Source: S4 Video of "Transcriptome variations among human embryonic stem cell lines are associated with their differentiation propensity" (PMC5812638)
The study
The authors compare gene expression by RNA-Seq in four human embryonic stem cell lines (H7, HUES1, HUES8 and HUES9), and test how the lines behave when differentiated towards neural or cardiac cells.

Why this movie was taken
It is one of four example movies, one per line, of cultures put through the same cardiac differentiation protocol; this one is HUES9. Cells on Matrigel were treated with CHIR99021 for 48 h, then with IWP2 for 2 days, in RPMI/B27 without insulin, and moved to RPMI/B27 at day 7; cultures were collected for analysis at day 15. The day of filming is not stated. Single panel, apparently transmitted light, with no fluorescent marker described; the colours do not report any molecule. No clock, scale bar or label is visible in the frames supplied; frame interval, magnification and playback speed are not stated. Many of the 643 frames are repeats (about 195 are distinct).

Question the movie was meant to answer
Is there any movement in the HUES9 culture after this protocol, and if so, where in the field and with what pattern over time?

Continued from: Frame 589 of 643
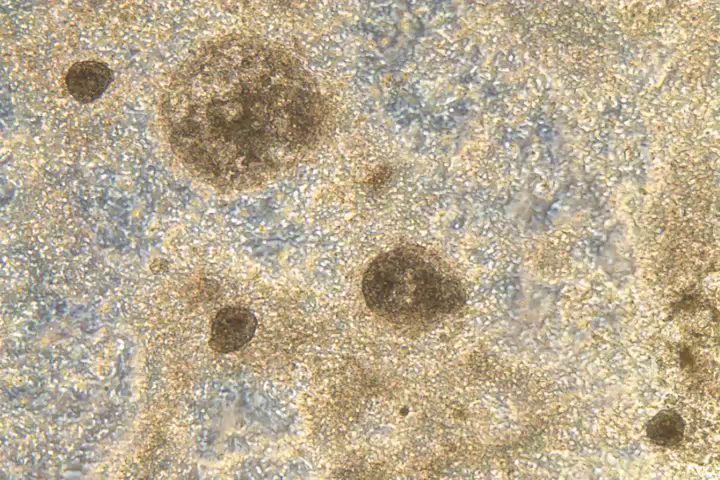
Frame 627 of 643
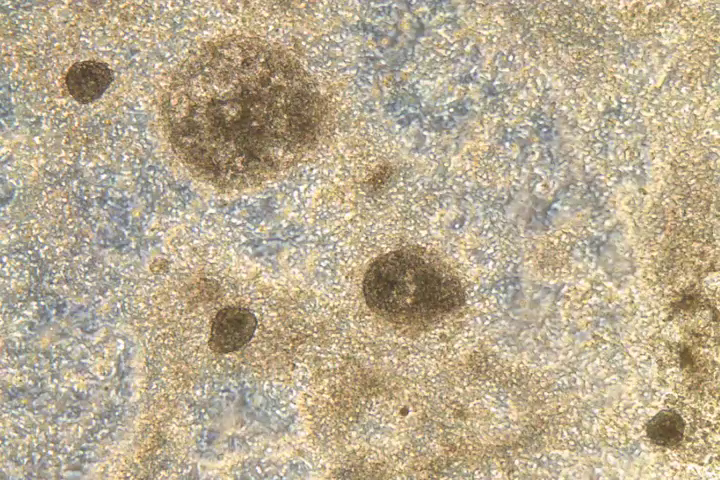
The linked group contracts for the tenth time, again together with its neighbour. After resting to about frame 619, the small dense aggregate next to the large one moves at about 621, the large mottled aggregate at 623–625 and the oval at 625, and the small dense aggregate beside the oval has contracted by 627. The spacing is 52 frames, the shortest yet.

The group has never skipped a beat, but its spacing ranges from 52 to 88 frames. Pacemaker cells of this kind would vary in that way if the site that fires first changes or if its slow depolarisation is unstable. The rims of the larger aggregates draw inward and pull a narrow ring of attached sheet with them, while the middle of the bridge stays still. The impulse therefore probably passes through cells that conduct without visibly shortening, or that shorten too little to see.

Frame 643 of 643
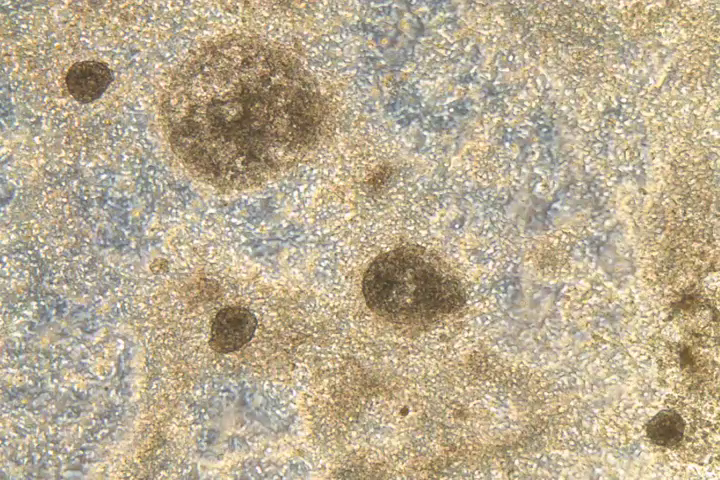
The linked group relaxes as the movie ends: the large mottled and oval aggregates are still well contracted at about frame 633, ease outward from 635 and have only a small part of their contraction left at 643. The small dense aggregate beside the oval relaxes over the same frames. The thick patch of sheet beyond the oval starts to change again at about 637, some 200 frames or more after its last paired twitch began.

Over the whole movie the HUES9 culture beats in several islands. The large, the oval and the small aggregate next to the large one fire together ten times, every 52–88 frames. The small aggregate beside the oval fires eleven times on its own clock, sometimes in step with them. The ridge aggregate twitches weakly six times and has been quiet since about 503. Most of the sheet never shortens. These contractions point to cardiomyocytes in small, incompletely joined groups, although no marker confirms their identity and no real rate can be given.

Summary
HUES9 cells, directed toward mesoderm with CHIR99021 and then treated with IWP2 to block Wnt secretion, form a dense sheet with thicker ridges and compact aggregates, and several of these beat. The large mottled aggregate, the oval one and the small dense aggregate next to the large one contract as a linked group ten times, at about frames 41, 129, 189, 249, 309, 385, 441, 515, 573 and 625. Each beat rises within a few frames, holds briefly and relaxes over the next ten to twenty, as calcium-driven twitches do. The small dense aggregate beside the oval beats eleven times on its own clock, from frame 23 on. The small dense aggregate by the thick ridge twitches weakly at about 99, 161, 221, 295, 411 and 503. A small thick patch of sheet beyond the oval contracts in close pairs near 237–251 and 411–435, and changes again from 637; an earlier change at 15–43 is less certain. Most of the sheet does not shorten. Cardiomyocytes in small, incompletely joined islands would explain this, but no marker confirms their identity.

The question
Yes, the HUES9 culture moves, in separate islands that cover a small part of the field. The shifts are small, a pixel or so at most places, but they draw inward toward each large aggregate's centre, recur at the same sites and return to rest, while sheet away from these sites does not move with them. The islands fire at different times, so neither stage drift, refocusing nor a refresh of the video explains them. The linked group never skips a beat but is not strictly regular: its spacing is 52–88 frames, on average about 65. The small aggregate beside the oval averages about 60. A narrow ring of sheet around the larger aggregates is tugged passively. The same measurement on the H7, HUES1 and HUES8 movies shows movement over much more of the field, though one field per line and unknown magnification make that a weak comparison. No real beat rate can be given because the frame interval is unknown.

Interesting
1. The linked group seems to be activated in sequence, and the start changes. In most beats the small aggregate next to the large one moves first and the large or oval one two to six frames later; at 189 and 385 the oval leads by about four frames. An action potential crossing the sheet explains this better than one aggregate pulling another, since each of the two larger ones draws toward its own centre and the middle of the bridge stays still. Moving pacemaker regions are known in other stem cell-derived cardiac cultures (PMC8920264). Confidence is moderate, as the lags are near the sampling limit. Fast calcium or voltage imaging, before and after cutting the bridge or blocking gap junctions, would test it.

2. The small aggregate beside the oval falls in and out of step. It fires apart from the linked group at 23, 91, 139, 371 and 495, and within a few frames of it at about 187, 245, 309, 439, 571 and 625. Weak coupling through poorly conducting cells is one reading; cardiac cells joined by fibroblasts also lose and regain synchrony (PMC3123623). Two similar clocks coinciding by chance is the other. A longer recording, or pacing one aggregate while imaging the other, would separate them.

3. The thick patch fires in pairs at long intervals. Early or delayed afterdepolarisations in cells with immature calcium handling could cause this, but this is a guess from two clear pairs. Calcium imaging with and without ryanodine receptor or calcium-channel block, and troponin T staining of the patch and the quiet sheet, would show whether the cells are cardiac and why they repeat.

